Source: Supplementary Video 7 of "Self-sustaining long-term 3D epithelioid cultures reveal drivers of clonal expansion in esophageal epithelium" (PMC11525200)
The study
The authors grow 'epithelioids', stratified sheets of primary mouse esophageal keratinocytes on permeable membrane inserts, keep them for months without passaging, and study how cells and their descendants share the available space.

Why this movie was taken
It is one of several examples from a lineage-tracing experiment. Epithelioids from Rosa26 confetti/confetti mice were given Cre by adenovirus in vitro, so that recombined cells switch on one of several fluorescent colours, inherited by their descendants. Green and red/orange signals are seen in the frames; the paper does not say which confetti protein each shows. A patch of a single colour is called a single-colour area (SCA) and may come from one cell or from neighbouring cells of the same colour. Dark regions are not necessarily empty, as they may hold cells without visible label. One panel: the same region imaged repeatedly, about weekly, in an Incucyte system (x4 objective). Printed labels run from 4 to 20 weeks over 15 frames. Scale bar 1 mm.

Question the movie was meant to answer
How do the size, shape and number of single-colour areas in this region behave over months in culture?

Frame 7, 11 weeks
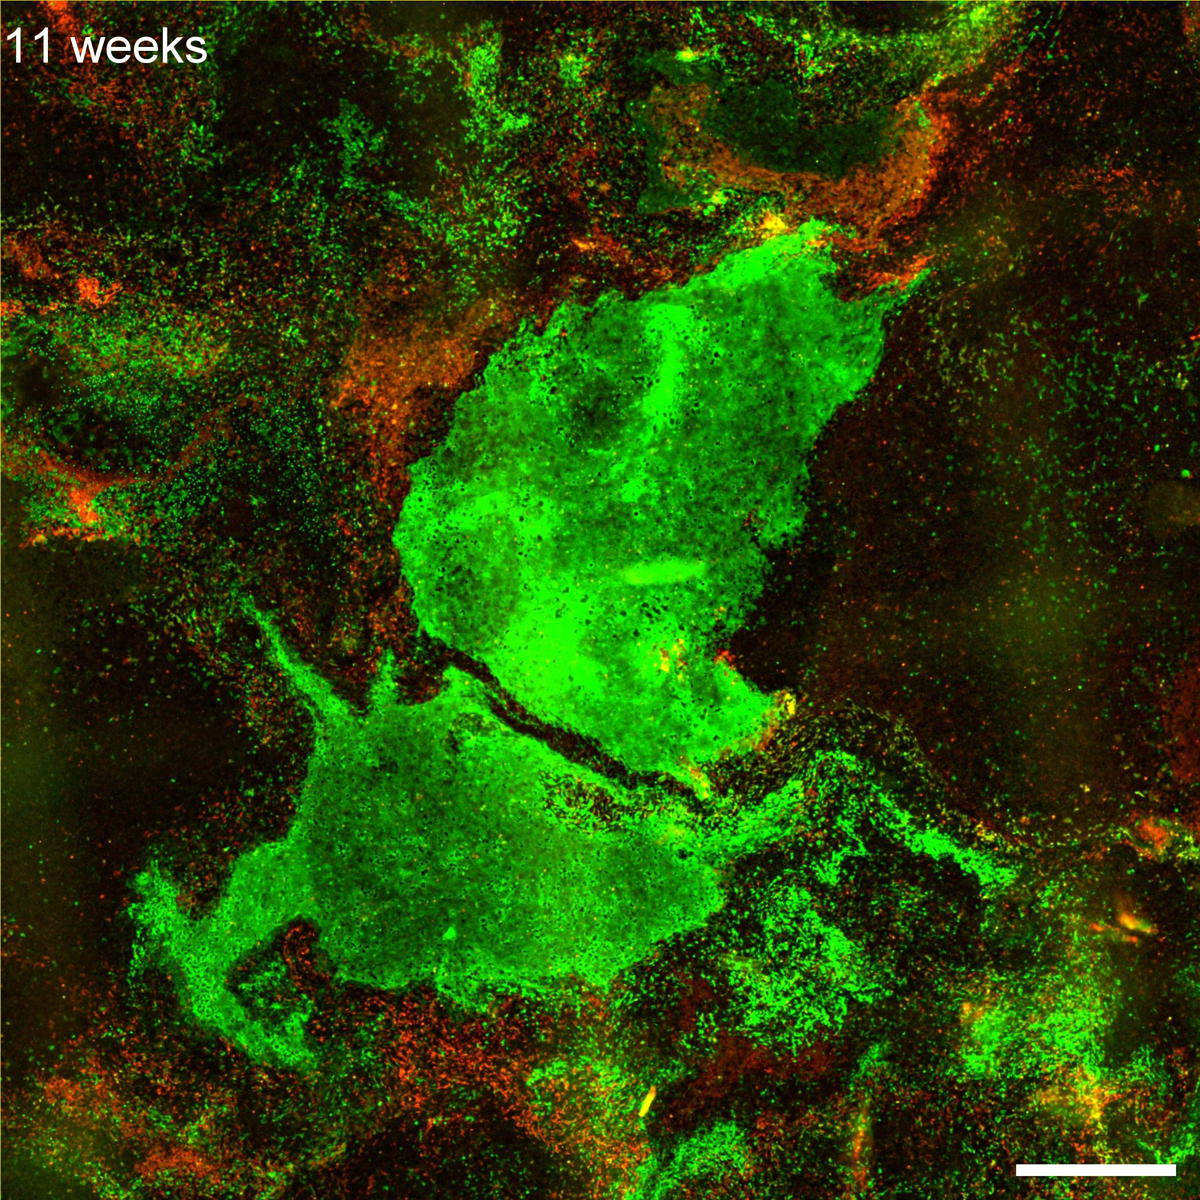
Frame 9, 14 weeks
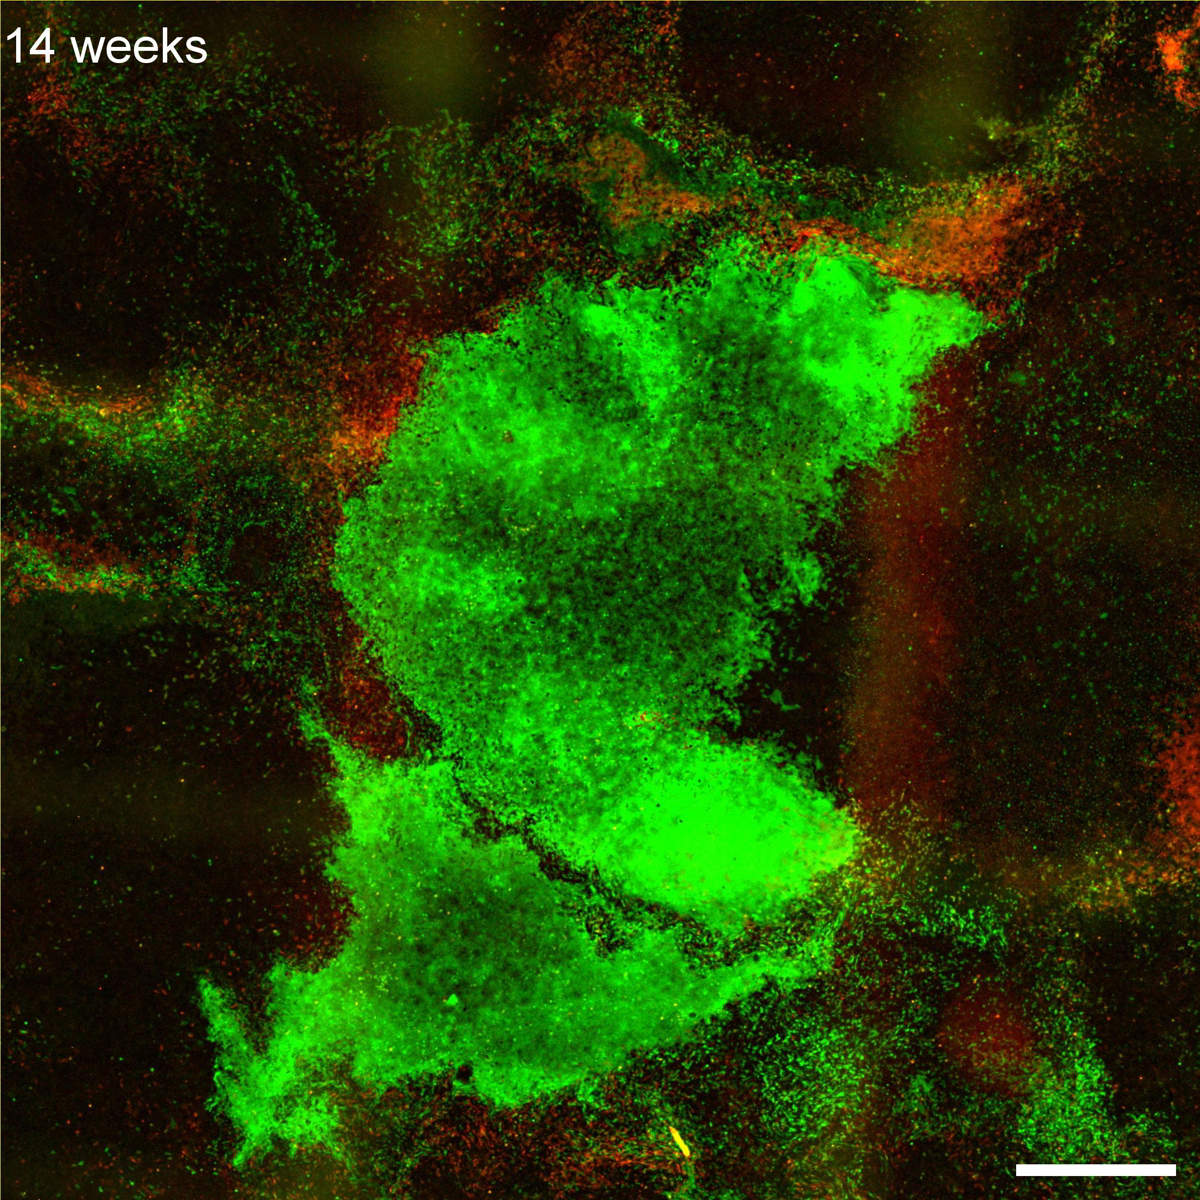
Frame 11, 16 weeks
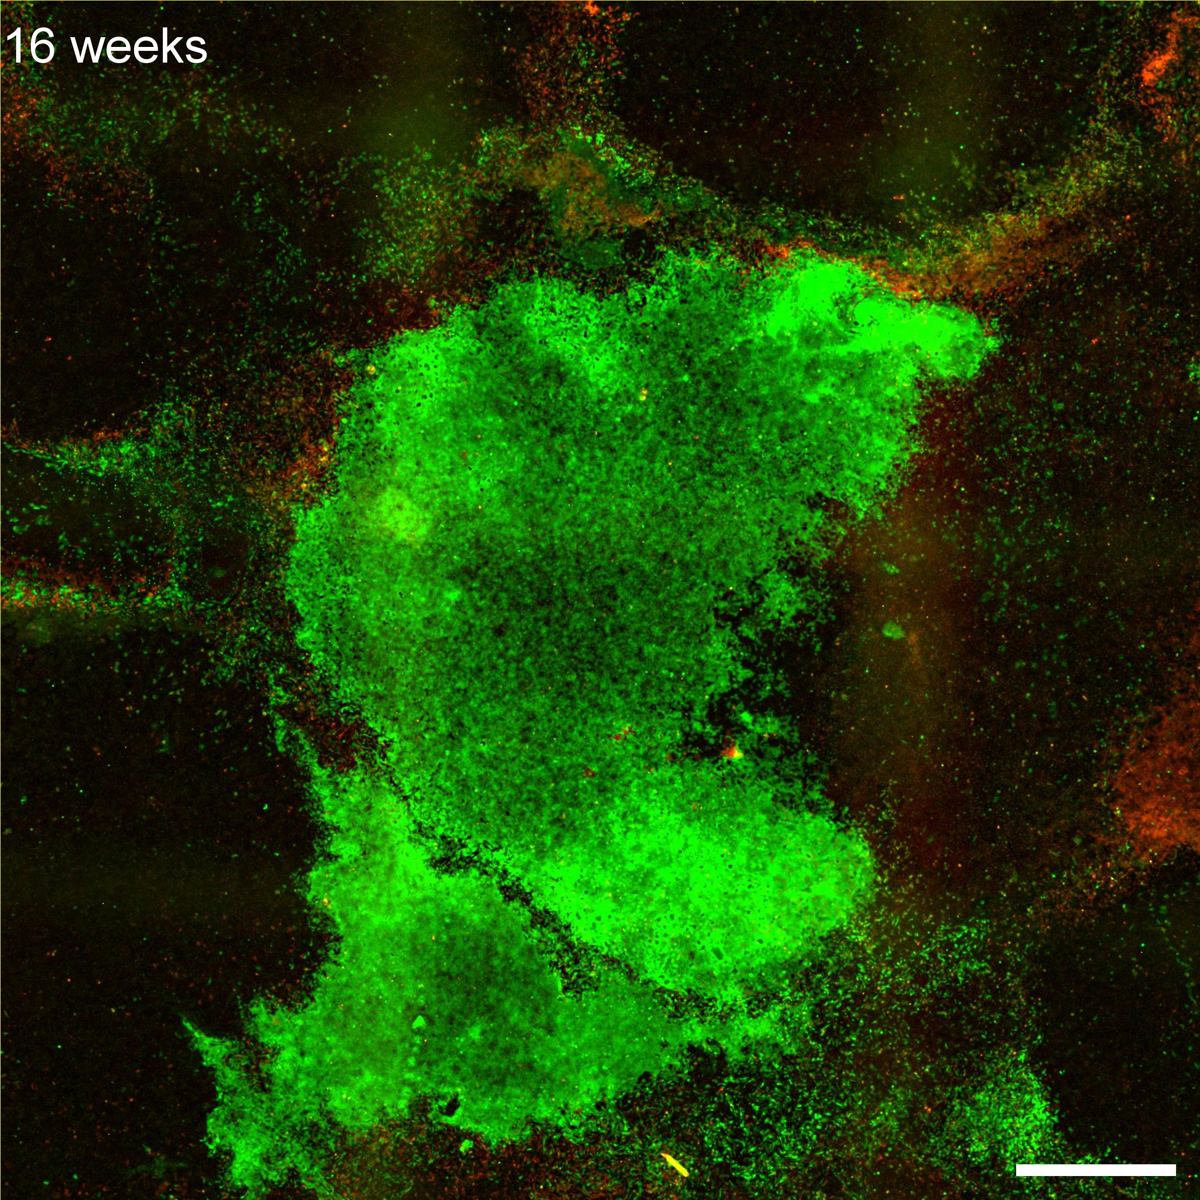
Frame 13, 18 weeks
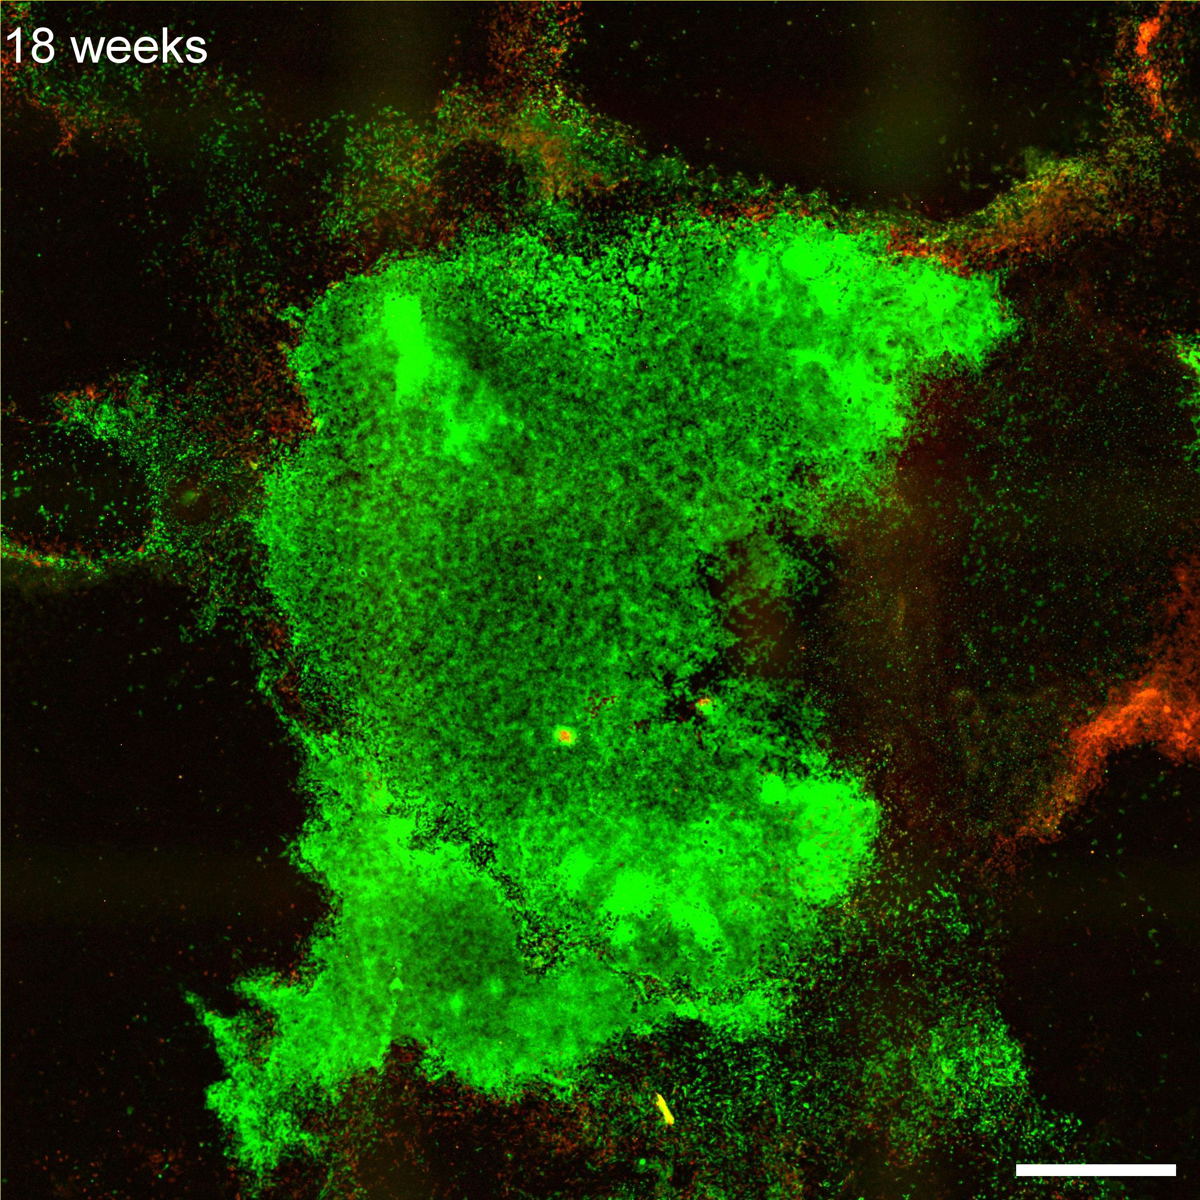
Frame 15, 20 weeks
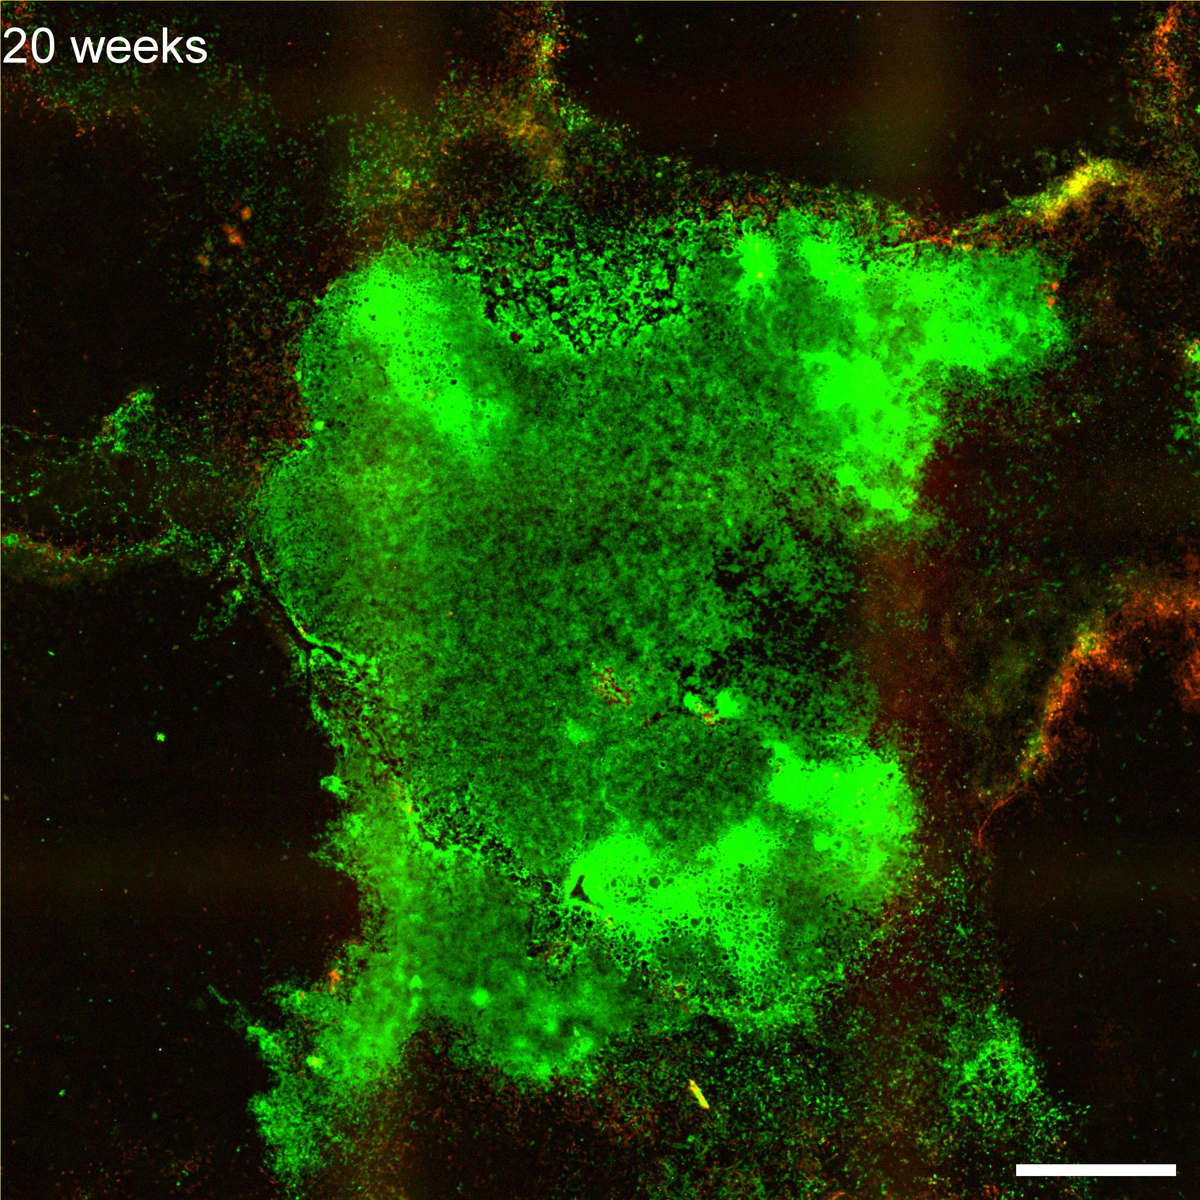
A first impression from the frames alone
A small red/orange-labelled cell cluster persists inside the winning lineage for about six weeks. Frames: a tight group of red/orange specks with dark gaps, roughly 0.2 mm across, recurs at nearly the same place in the sheet at every time point from 14 to 20 weeks and is most conspicuous at 20. Fainter specks lie nearby at 11 and 13 weeks, but I cannot link them securely. Other red/orange lineages at the sheet's outer margin thinned away over the same months. Established: differentiated cells should be shed within such a period, so a persistent label normally implies a maintained basal source. Inference: an engulfed minority lineage may hold a stable niche once surrounded, so loss at a moving front need not mean it is less fit everywhere. Trapped cornified material is the main alternative.

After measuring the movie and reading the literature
Red patch recurs inside an expanding green clone
In one months-long culture of mouse gullet cells, a tiny red-labelled patch was seen inside a spreading green sheet at every weekly image from 14 to 20 weeks, but whether it is one living lineage throughout, and whether being surrounded protects it, was not tested.

The tests that would settle this, sections through the patch with basal and differentiation markers and a survey of other islands, cannot be run on these movies. Registration was run and supports a single object only from 17 to 20 weeks: red moved with the best-matching green texture in 3 of 7 weekly intervals.

What is seen is narrower but real. In one sheet, red label recurs at one site at 7 of 7 time points from 14 to 20 weeks, and from 13 weeks it ranks first in local red density at 6 of 8 time points and second at 2 of 8. Its area fell from 564 px at 14 weeks to 288 at 16, then rose to 1059 at 20. Integrated red beats random sheet sites at only 2 of 9 time points. At 3 of 8 time points red lies in gaps of the green label, as cells within the sheet would; at the other 5 it does not measurably. Early images are bright and yellowish, later ones dim and reticulate, so two different objects remain possible. By eye, the red came from cells on the edge of the bay at 9-11 weeks, and a thin line towards the bay tip remains, so complete enclosure is also unproven.

The likeliest account is a small living remnant under ordinary turnover (about 55%). With assumed neutral rates, 7 founders survive six weeks in 96-100% of simulated runs, so persistence alone needs no niche. The late rise sits less easily: doubling in four weeks is 1-7% from 7 founders and 7-16% from 3, and tripling is at most 4%. Focus may contribute and was not controlled.

A protective niche is not shown. The red share of Video 8 falls from 6.8% to 0.9% over 14-20 weeks, but in the main movie the same measure is roughly flat from 15 weeks. Video 8 also appears to show the same sheet, so it is not an independent control. Of 5 other movies opened, 0 give a clean repeat, and at most 2 could have.

Fig. 5 and Extended Data Fig. 4d show the experiment; the latter prints this field without marking the patch. The paper follows only areas recognisable at week 4 and reads most behaviour as neutral drift. Clone fragmentation is known. What is left as new is one descriptive case, most likely ordinary.

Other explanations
1. Successive different objects, such as surface debris early and a red patch later or newly in focus: about 22%. For: change of appearance at 16-17 weeks, failed early registration, no green exclusion before 17 weeks. Against: the site is first or second in red density at 8 of 8 time points.
2. Trapped cornified or autofluorescent material throughout: about 12%. For: bright specks are common, and 5 of 8 time points show no green exclusion. Against: green gaps at 3 of 8, late enlargement, transience of the nearby blob. No section excludes it.
3. Protected niche or regained fitness inside the enclave: about 8%. For: the late rise; the red-dominant share of Video 8 falls from 6.8% to 0.9% over 14-20 weeks. Against: n = 1 chosen because it persisted; Video 8 is one overlapping field measured whole, not at a traced front; in the main movie the same measure is roughly flat from 15 to 20 weeks (1.95, 2.21, 1.65, 2.06, 2.17, 1.59%), with 6.1% at 14 weeks inflated by a red band; the cluster itself shrank until 16 weeks.
4. Imaging artefact such as stitching or bleed-through: about 3%. Against: movement with texture at 17-20 weeks and red in green gaps.

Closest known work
Nearest: PMC11525200 (opened in passages, with figures and Supplementary Note). Same movie and culture; reports neutral drift and gradual loss of SCA. What is left as new: only the description of one small red patch inside the growing SCA, which the parts read do not mention.
PMC9794873 (opened in passages): clones fragment and merge through rearrangement, intercalation and random division and loss, so detached same-colour groups are expected. Differs: statistical review, no followed island.
PMC8510697 (opened, one passage with model equations): spatial single-progenitor model of esophageal clones. No island result in that passage.
PMC6049397 (abstract only): simulated neutral drift in mosaic cornea.
Colom 2020, cited in the supplement, was not found by search and was not read, so absence from print is not established.

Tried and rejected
Whole-frame phase correlation of green: the normalised version locked to zero, the unnormalised gave coarse shifts. Local green tiles: agree by best score in 3 of 7 intervals only. Pearson red-green correlation weak: +0.15, +0.05, +0.09, -0.12, -0.05, -0.29, -0.14, -0.24, -0.09 for 11, 13-20 weeks. Whole-sheet peak ranking was contaminated by the upper red fringe, so an interior box was used, drawn around the site. Main-movie red fraction does not show a front decline after 15 weeks. The earlier draft's wording that the reader understated the duration is withdrawn: the 9-13 week links are by eye.

